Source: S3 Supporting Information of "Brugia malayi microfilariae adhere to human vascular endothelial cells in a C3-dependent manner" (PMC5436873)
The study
The authors model in vitro how microfilariae (Mf, the blood-dwelling first-stage larvae) of the filarial nematode Brugia malayi interact with human vascular endothelial cells. Mf leave the peripheral blood for part of each day and are then found mainly in lung capillaries.

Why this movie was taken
It is one of the flow-chamber recordings. Human umbilical vein endothelial cells (HUVEC) were grown as a confluent monolayer in a fibronectin-coated microfluidic channel, and B. malayi Mf were passed over them in medium with 10% human serum at 1.0 dyne/cm2, the study's high flow setting; a companion movie uses 0.1 dyne/cm2. Single greyscale transmitted-light view, no fluorescent marker; Mf are the thread-like worms. No clock, scale bar or label is printed; frame interval, magnification and flow direction are not given. The identification rests on file number and caption; nothing in the frames confirms the flow setting.

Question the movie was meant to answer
How do Mf behave at the HUVEC layer at this flow rate, and does each worm stay in place or move through the field?

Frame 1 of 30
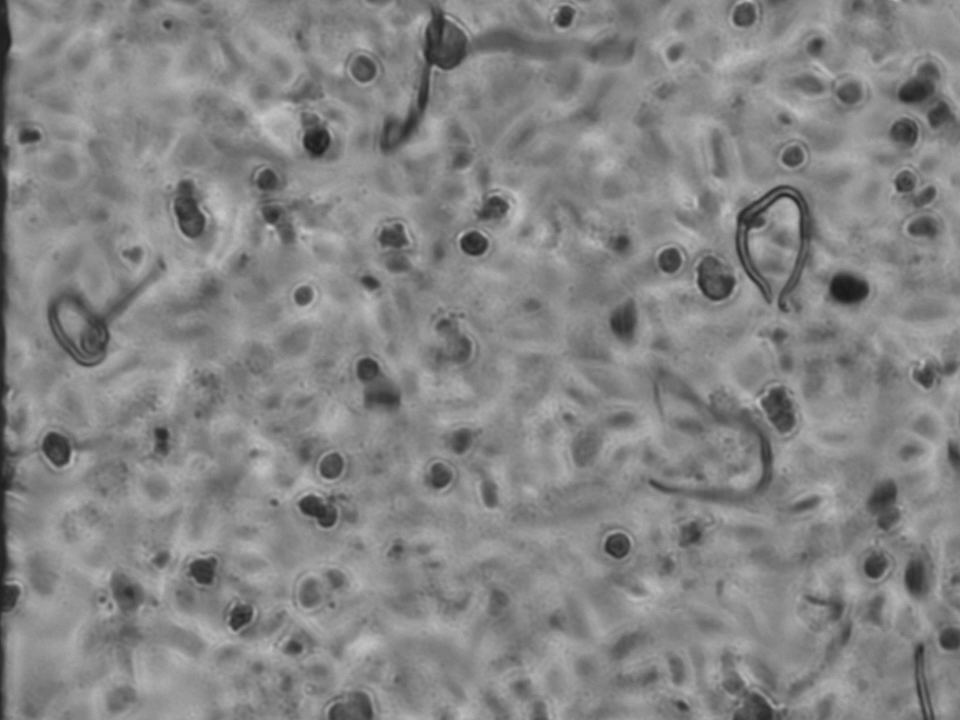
Brugia microfilariae are sheathed larvae, a few hundred micrometres long and only several wide, that bend by contracting longitudinal body-wall muscle against a pressurised body cavity. In the host they spend part of each day in lung capillaries, where blood flow would sweep away any worm that could not hold on, wedge itself or swim against it. Here the HUVEC monolayer stands in for the vessel wall, human serum supplies factors that might link worm to cell, and flow supplies the drag. The test is whether anchorage or muscular effort can match that drag.

About five worms are in view, one of them cut off by the field edge. They are bent in different ways instead of being lined up in one direction: one is an open loop with its two ends almost meeting, another is coiled with a straight, blurred end. The looped worm is sharp along most of its length, while others pass in and out of focus, so parts of their bodies probably lie at different heights above the endothelium. The flat HUVEC give only a faint mottled background; the many dark, rounded bodies are probably loosened or dying cells, though unlabelled contrast cannot identify them. A single frame cannot show whether any worm is attached or drifting.

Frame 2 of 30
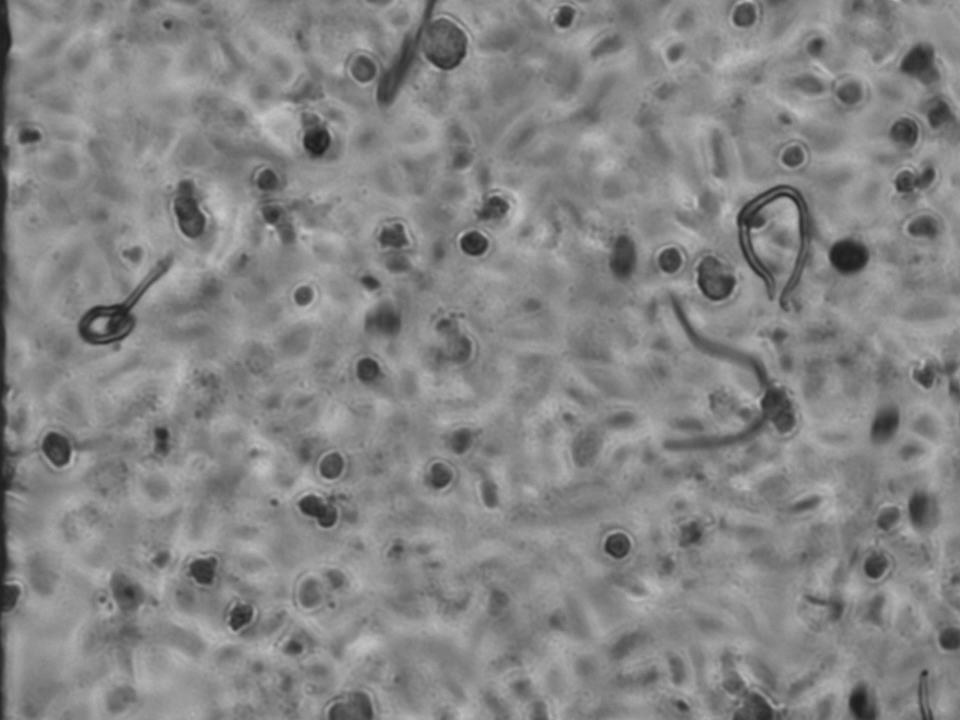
The worms are behaving differently under the same flow. Several blurred, rounded cells shifted a similar distance in one direction while most sharp cells and the endothelium stayed put, so loose cells are probably drifting downstream above the HUVEC layer. The open-looped worm held its position and nearly its whole shape, which fits a firm hold on the surface but does not show what holds it.

The coiled worm tightened its coil while its straight end stayed in nearly the same place and came into focus, so body-wall muscle is probably bending it around a fixed point near that end. The hook-shaped worm unfolded one end and moved about as far as the drifting cells, as did the visible end of the worm beside the large rounded cell; drag may be carrying both as they bend. The worm cut off by the field edge drew its tip back about two body widths the opposite way, nearly as far as a nearby loose cell drifted downstream, which passive drift would not explain.

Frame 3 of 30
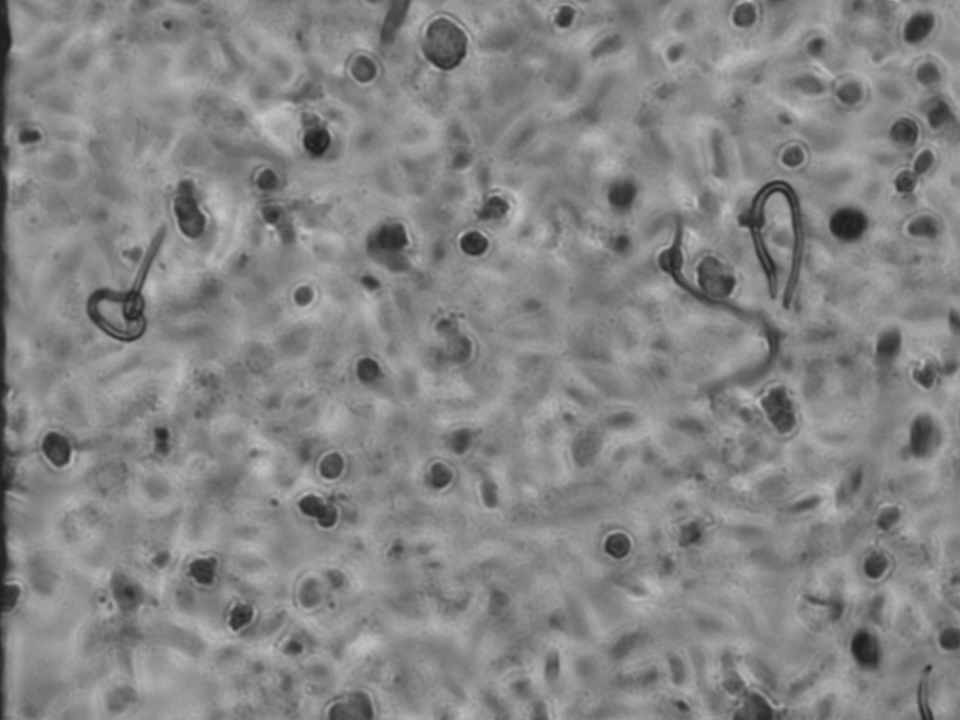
Drag and grip are now separating the worms. Blurred loose cells have again shifted together in one direction while the endothelium stayed put, so that direction is probably downstream. The hook-shaped worm travelled the same way, its leading end about as far as the faster cells and its bend less far, while its body passed over stationary cells. It is probably being carried above the HUVEC while still changing shape. The worm beside the large rounded cell has almost left the field at a similar pace.

The open-looped worm kept both ends nearly in place as its loop narrowed and one limb slid across a small dark body. Body-wall muscle probably drove the bend, so this worm is held but not rigid; attachment near the ends is possible.

The coiled worm's straight end moved downstream and its coil opened while staying roughly in place, which weakens my suggestion of a fixed point near that end. The edge-cut worm barely moved, so its earlier upstream shift may have been only a wiggle.

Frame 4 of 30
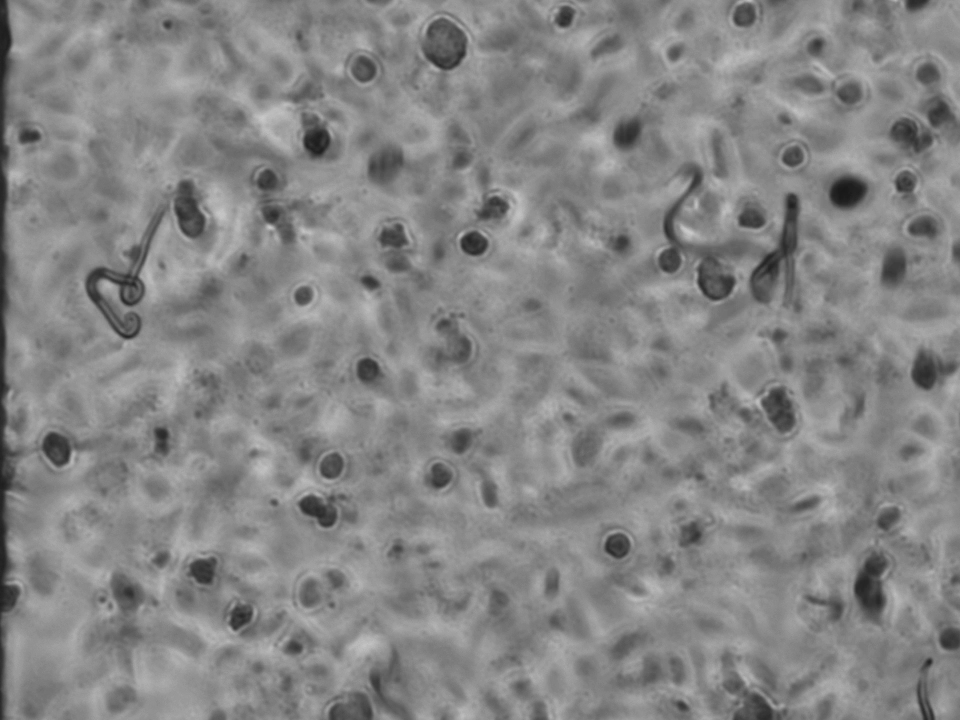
The open-looped worm is still resisting the flow while reshaping strongly, which points to a hold near one end. That end and its straight limb stayed in place, while the rest folded into a tight side loop and slid off the dark cell it had crossed, leaving that cell where it was. This weakens my suggestion of attachment near both ends. Body-wall muscle probably drove the fold, but the drifting hook-shaped worm's blurred rear now reaches the same spot, so contact could have contributed; different heights may only make them overlap.

The hook-shaped worm went downstream with the loose cells, its rear bend farther than its leading end, so it is bunching up as it is carried. The worm beside the large cell has left the field.

The coiled worm's straight end extended a little downstream and its coil opened into an angular bend, but its far bend barely moved: it is flexing more than travelling. The edge-cut worm again barely moved. A faint curved thread at the upstream edge may be another worm arriving.

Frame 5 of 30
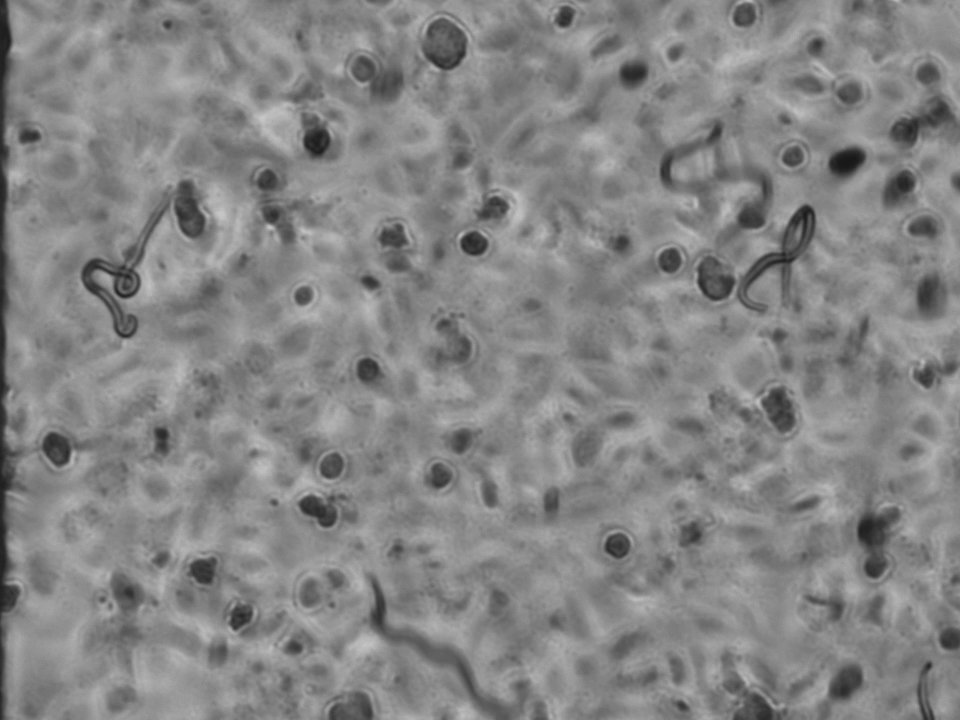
The held worm is working its free limb against the flow while keeping its hold. The open-looped worm's straight limb and its upstream tip stayed put beside unmoved endothelium, while its side fold unwound and the free limb bowed out upstream, its tip now turned back toward the straight limb and lying close to where it lay before the fold. Drag should push that limb downstream, so body-wall muscle, perhaps helped by elastic recoil, probably drove the swing. The return of the free tip makes some hold at both ends possible again. Because the hook-shaped worm's rear has now cleared this spot, contact is less needed to explain the reshaping, and the two worms did not stay entangled.

The hook-shaped worm was carried farther downstream, bending into a zigzag. The suspected newcomer is indeed another microfilaria: its leading part, extended in shallow waves, advanced about as far as the faster loose cells, so it is probably riding the flow. Loose cells moved at unequal speeds, as expected if those nearer the endothelium meet slower fluid.

The coiled worm crept only slightly downstream and the edge-cut worm stayed, so worms that hold position and worms that drift coexist at this flow rate.

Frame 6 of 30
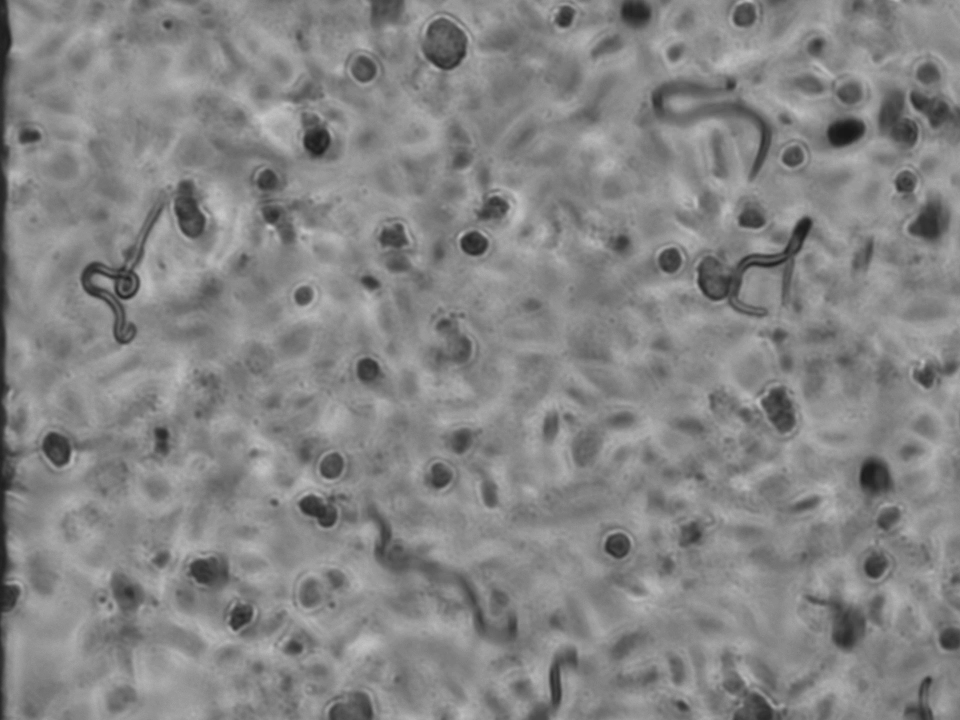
Flow is still sorting the worms into carried and held groups. The newcomer moved downstream about as far as the faster loose cells, bringing its hooked rear into view; it kept shallow waves but grew more blurred, probably because it travels above the endothelium. A further microfilaria has entered behind it. The hook-shaped worm also went downstream, its zigzag opening into a hairpin with a trailing limb; its parts moved unequally, so it is still changing shape as it is carried.

The held worm bends without losing ground. Its straight limb stayed put while its loop closed and shifted slightly upstream, and its free limb bowed against or over the large cell, whose near edge now looks flattened. Muscle probably drove this, since drag alone would not pull the loop upstream. The cell stayed put, so contact could brace the worm, but overlap at different heights is equally possible.

The coiled worm flexed only slightly, and the edge-cut worm's tip shifted a little upstream, consistent with local bending rather than drift.

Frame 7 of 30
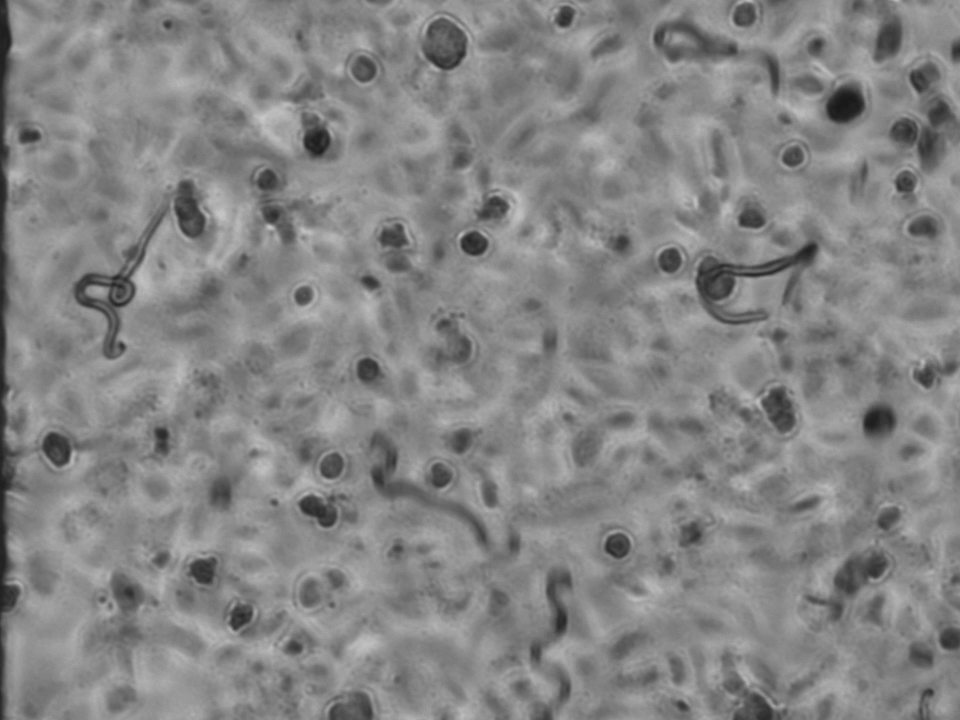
The held worm is bending across and around the large cell without giving up its place. Its straight limb stayed near the same spot and its closed loop moved farther upstream. The middle of its free limb slid sideways over the cell and now curves round the cell's far side, but the free tip barely moved. Body-wall muscle probably drove this, since drag would pull the loop downstream. The cell stayed put and its near edge looks rounded again, so worm and cell probably lie at different heights; the earlier flattening may have been overlap, and bracing is less needed to explain the hold.

The hook-shaped worm, the newcomer and the worm behind it all advanced downstream, faster than two dark loose cells that are easy to follow, as expected if they ride in faster fluid farther from the HUVEC. The follower now shows several waves, but its bends give it no visible hold. The coiled worm kept its straight end nearly in place while its opposite end shifted upstream, and the edge-cut worm's tip curled slightly upstream: both are flexing locally.

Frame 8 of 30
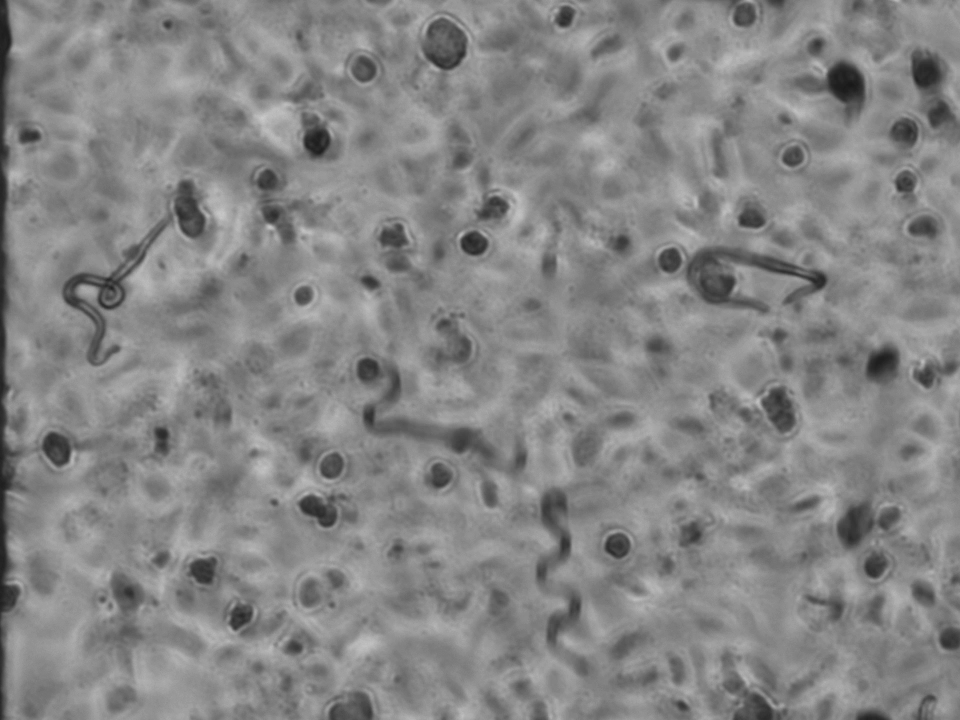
The held worm has wrapped more closely round the large cell and still gives no ground. Its straight limb's tip and its free tip stayed nearly in place and its tight fold moved farther upstream, while the long limb slid off the cell to its downstream side. The arc on the cell's upstream side also moved downstream, up against the cell. Opposite movements in one body are more than drag would produce, so body-wall muscle is probably redistributing the bends. This makes bracing against the stationary cell plausible again, although the worm's blur leaves their relative heights uncertain.

The hook-shaped worm has essentially left the field. The newcomer and the follower, whose wavy body is now nearly all in view, again outran the two dark loose cells; both remain blurred and show no hold.

The coiled worm shifted slightly upstream and sideways while its far hook opened, and the edge-cut worm's tip edged upstream. These small shifts fit flexing near a hold better than carriage by flow.

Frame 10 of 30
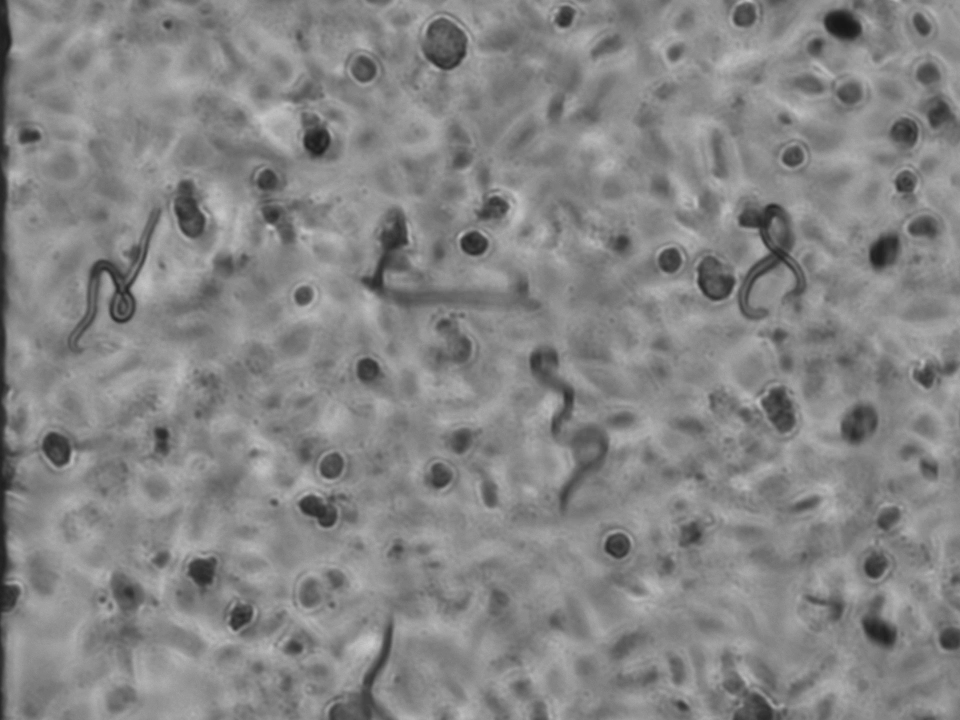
The held worm is now acting like a tethered line: both ends kept almost exactly the same places, close together, while the middle slid off the large cell and streamed downstream, first as an open hairpin and then as a crossed loop. Drag accounts for the downstream sweep, but the crossing probably also needed bending by body-wall muscle. Because the worm kept its position after leaving the large cell, bracing against that cell is not required, and attachment near one or both ends, which I had doubted, is likely again. What binds it cannot be seen.

The newcomer and the follower kept travelling downstream at a steady, similar pace. The follower swung its rear into a broad bend, so movement alone does not stop a worm. Another microfilaria entered from upstream at about their speed.

The coiled worm flexed and straightened its far hook without being carried off. The edge-cut worm's tip withdrew upstream out of view, opposite to passive drift.

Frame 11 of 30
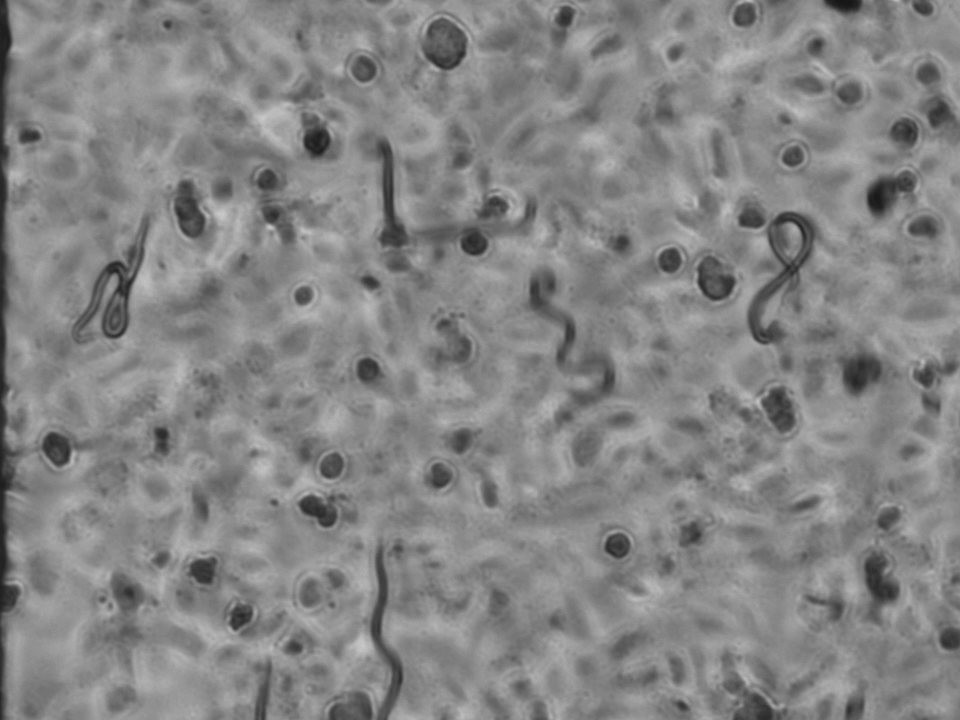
The held worm is shifting its body upstream without letting go, which is more than a limp tether would do. Its hooked end moved about two body widths upstream and its crossing point followed, while its downstream loop swung sideways, uncovering the small dark cell, which stayed put. Drag opposes the upstream shift, so body-wall muscle probably drove it. The hooked end is therefore not a fixed anchor, as I suggested it might be; the thin opposite tip stayed closer to its old position and is the better candidate, though no attachment is visible.

The coiled worm folded more tightly, its inner loop lengthening upstream while its straight end slipped slightly the same way, again fitting local flexing.

The newcomer, follower and third arrival all advanced downstream, faster than nearby loose cells. The third now trails a long, shallowly waved body, and the tip of yet another probable microfilaria has appeared upstream. The follower's rear folded sharply as it travelled, so vigorous bending still gives it no visible hold.

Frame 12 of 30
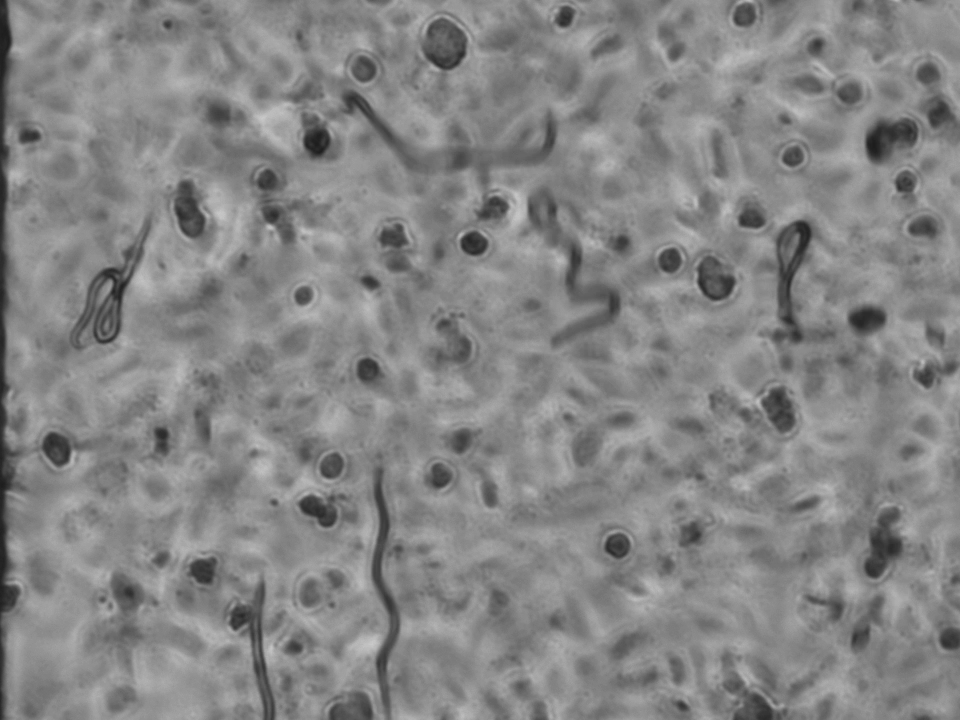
The held worm is narrowing its outline without being carried off. Its crossed loop drew into a slender teardrop, the two limbs now running side by side, while its hooked end straightened and swung sideways beside a small dark body that stayed put. The loop's downstream bend slipped slightly upstream, against drag, so body-wall muscle probably still drives the reshaping. The thin tip I favoured as anchor can no longer be picked out: the hold now seems to lie somewhere near the gathered upstream part, but whether it grips the endothelium or this dark body is unresolved.

The upstream tip seen last time does belong to another microfilaria. It and the third arrival, both gently waved, moved downstream with the follower at nearly the same pace, outrunning the dark loose cells. The newcomer opened its right-angled bend and spread across the flow, its parts advancing unequally as it cleared a stationary cell without catching.

The coiled worm widened its inner loop and edged slightly upstream, remaining held.

